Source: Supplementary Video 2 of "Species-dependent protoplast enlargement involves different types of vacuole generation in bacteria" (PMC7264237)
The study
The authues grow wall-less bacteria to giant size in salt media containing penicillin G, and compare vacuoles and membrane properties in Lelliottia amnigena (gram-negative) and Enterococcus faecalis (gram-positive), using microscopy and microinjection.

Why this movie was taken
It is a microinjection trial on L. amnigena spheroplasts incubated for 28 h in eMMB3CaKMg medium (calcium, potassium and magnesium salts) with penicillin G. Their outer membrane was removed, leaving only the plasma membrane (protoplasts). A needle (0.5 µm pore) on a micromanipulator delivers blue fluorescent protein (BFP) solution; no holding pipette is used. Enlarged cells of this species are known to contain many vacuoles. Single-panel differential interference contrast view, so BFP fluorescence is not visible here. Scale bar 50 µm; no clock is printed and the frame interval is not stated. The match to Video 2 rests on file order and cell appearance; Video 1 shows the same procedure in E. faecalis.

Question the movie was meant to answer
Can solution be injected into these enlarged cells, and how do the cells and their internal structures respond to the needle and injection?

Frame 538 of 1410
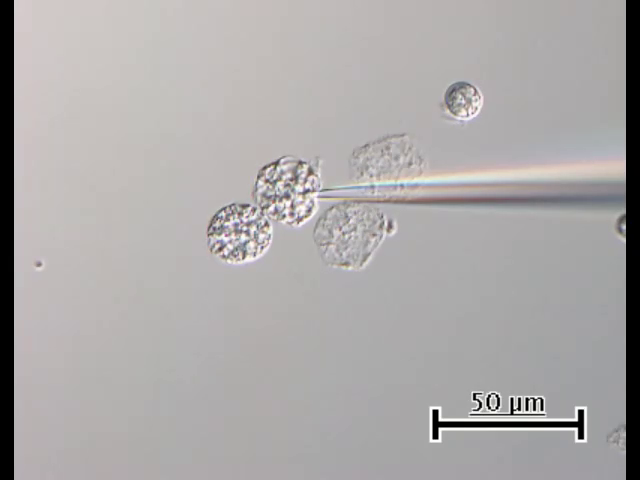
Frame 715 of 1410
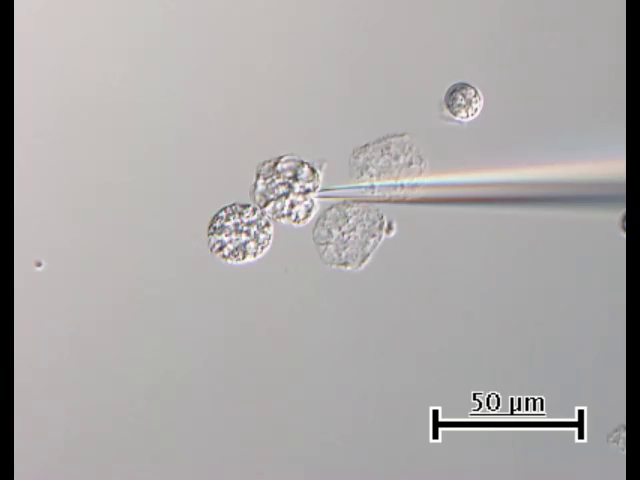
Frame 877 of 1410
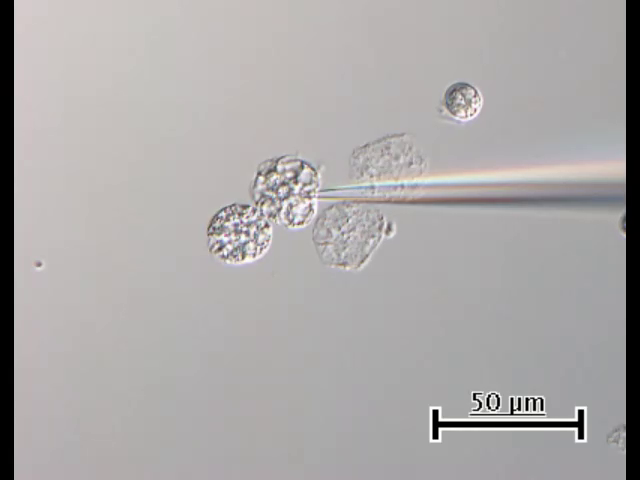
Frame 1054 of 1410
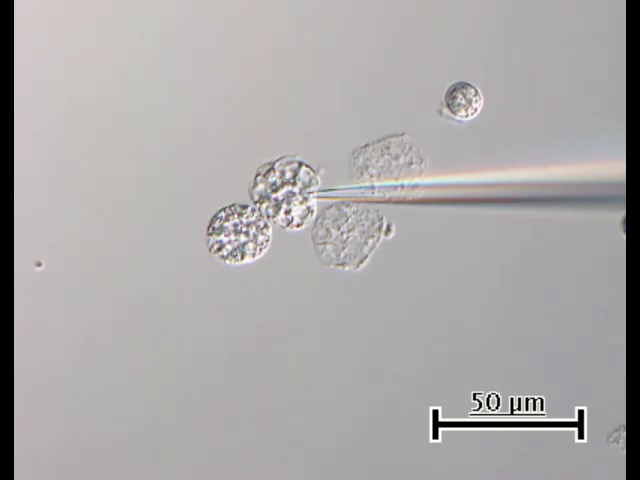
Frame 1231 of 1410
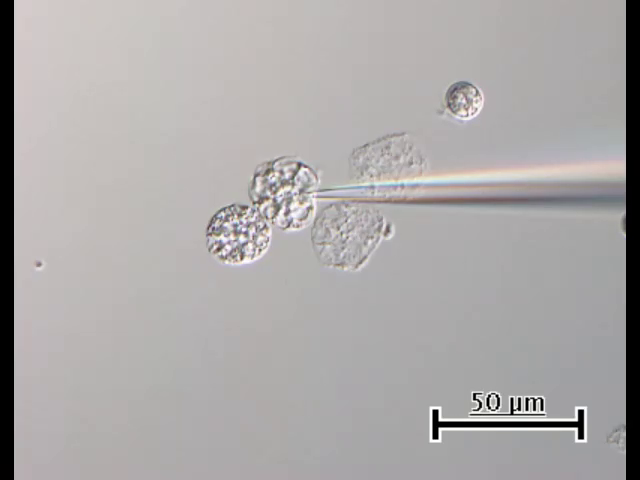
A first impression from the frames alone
The cell enlarges but becomes lobed instead of tense and round. Seen: the target's mean diameter grows from about 22 to nearly 24 µm while its outline changes from a sphere to lobes, with a dome and an indented needle site. The neighbour does neither. Established: water entering under a fixed membrane area should raise tension and smooth a wall-less cell. Inference: apparent surface is being gained at least as fast as volume, so vacuoles may be adding membrane to the surface, folds may be opening, or the cell may be flattening. An enlarged bacterium using vacuole membrane as a surface reserve would be notable.

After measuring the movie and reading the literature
Needled giant bacterium looks wider and turns lobed
In one giant wall-less bacterium pressed by a needle, the outline widened while bulges appeared, partly smoothed and returned; a flat view cannot tell whether the cell gained membrane, took up water or simply flattened.

The tests that would settle this finding could not be run: there is no height information, no membrane label and no stated osmolarity of the needle solution. Whether surface was gained is therefore untested.

What is seen concerns one needled L. amnigena protoplast and one touching neighbour. The target's projected area rises 14-16% across three thresholds, the neighbour's about 0.5% at threshold 25. A circle fitted to the free edge widens 11-13%, against about 1%. About 40% of this occurs while the edge is still round. Bulges then appear, peak at frames 541-880 at up to about 1.4 µm, relax partly, and return after frame 1340, when the needle-side edge shifts. A notch stays at the needle. So the first reader's widening and lobing are real, but they are not one steady change.

The best guess, about even odds, is swelling: solution leaves the needle, vacuoles enlarge or merge, and those at the rim push out a slack membrane. By eye, small grains give way to fewer, larger compartments, and the Methods say the needle went in while releasing solution. One other L. amnigena cell, in Fig. S10, swells within 2 s and is a ghost at 6 s. Measurements also count against this reading. Interior texture coarsens only after lobing begins, and the whole target moves about 3 px when lobing starts, as a mechanical push would do. The paper places injection into the cytoplasm at 44 s, after essentially all the widening (frame rate inferred), and the cell then narrows slightly.

Flattening is a strong rival. These cells adhere to glass and this one is pressed against a neighbour. A sphere flattening at constant volume shows 15% more projected area with only 0.8% more surface. If the cell instead stayed near-spherical, folds or reserve membrane would be needed. Vacuole membrane joining the surface is the least supported option: no opening was noticed in the frames inspected, though this imaging could miss one.

None of the three other movies repeats the sequence; needle-linked bulges are visible by eye in all three. The paper prints the lobed target in Fig. 7a without comment. The nearest related result opened is pipette contact inflating vesicles within a lipid vesicle. What remains new is a measured, single-cell time course of a response the paper already pictures.

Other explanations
1. Flattening or squeezing at constant volume (about 35% as main cause). For: adherent cells; target pressed between needle and neighbour, moving left about 5 px and up about 3 px at lobe onset; a spheroid showing 15% more projected area at fixed volume needs 13% less height and only 0.8% more surface. Against: does not readily explain fewer, larger compartments, although a height change could alter which ones are in focus. Test needed: z-stack; cannot be run.
2. Folds or reserve membrane opening (about 30% as a contributor, overlapping the others). For: if near-spherical, surface rises 15% or more, beyond usual bilayer stretch (established knowledge); the paper calls the surface flaccid. Against: not seen. Test needed: membrane dye; cannot be run.
3. Vacuole membrane joining the surface (about 6%). For: paper says vacuole and plasma membrane are alike. Against: 0 openings to the outside noticed in the frames viewed by eye, though DIC at this resolution could miss one; rim compartments persist. Test needed: vacuole label; cannot be run.
4. Focus or compression artefact (under 5%): neighbour constant.
5. Needle-made membrane pocket as in Fig. 8 (about 10% contribution): fits the notch, not domes far from the tip.

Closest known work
PMC7264237 (source, opened): nearest. Same cell in Fig. 7a, and the flexible-membrane claim. Left as new: only the measured time course of widening and lobing in this one cell.
PMC7441142 (opened at passages): a pipette touching an adherent giant lipid vesicle inflates internal vesicles, drawing on a lipid reservoir; differs in being synthetic, calcium-driven and inward.
PMC7582836 (opened at passages): same group's review; protoplasts break below optimum osmotic pressure; no needle-induced lobing in the passages read.
PMC10859933, PMC8371123, PMC5123018 (search excerpts only, not opened): vesicle area regulation by osmotic cycles, animal-cell membrane reserves, L-form vesicles.
From memory, not found in searches 34, 35, 37, so a lead only: micropipette work on E. coli spheroplasts reporting a membrane reservoir.

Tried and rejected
Ghost cell as a second control: outline included needle. Whole-outline roughness (0.038 to about 0.070, staying high): includes notch and debris, replaced by a free-edge fit, so it neither supports nor refutes re-smoothing. E. faecalis automatic outlines included needle and halo. Target contrast fell 40.7 to 38.5: dilution and flattening not separable. First segmentation run returned nothing. My earlier draft called lobing a passing phase; withdrawn, because residuals rise again after frame 1340 and departures at 881-1330 remain about twice the early value.

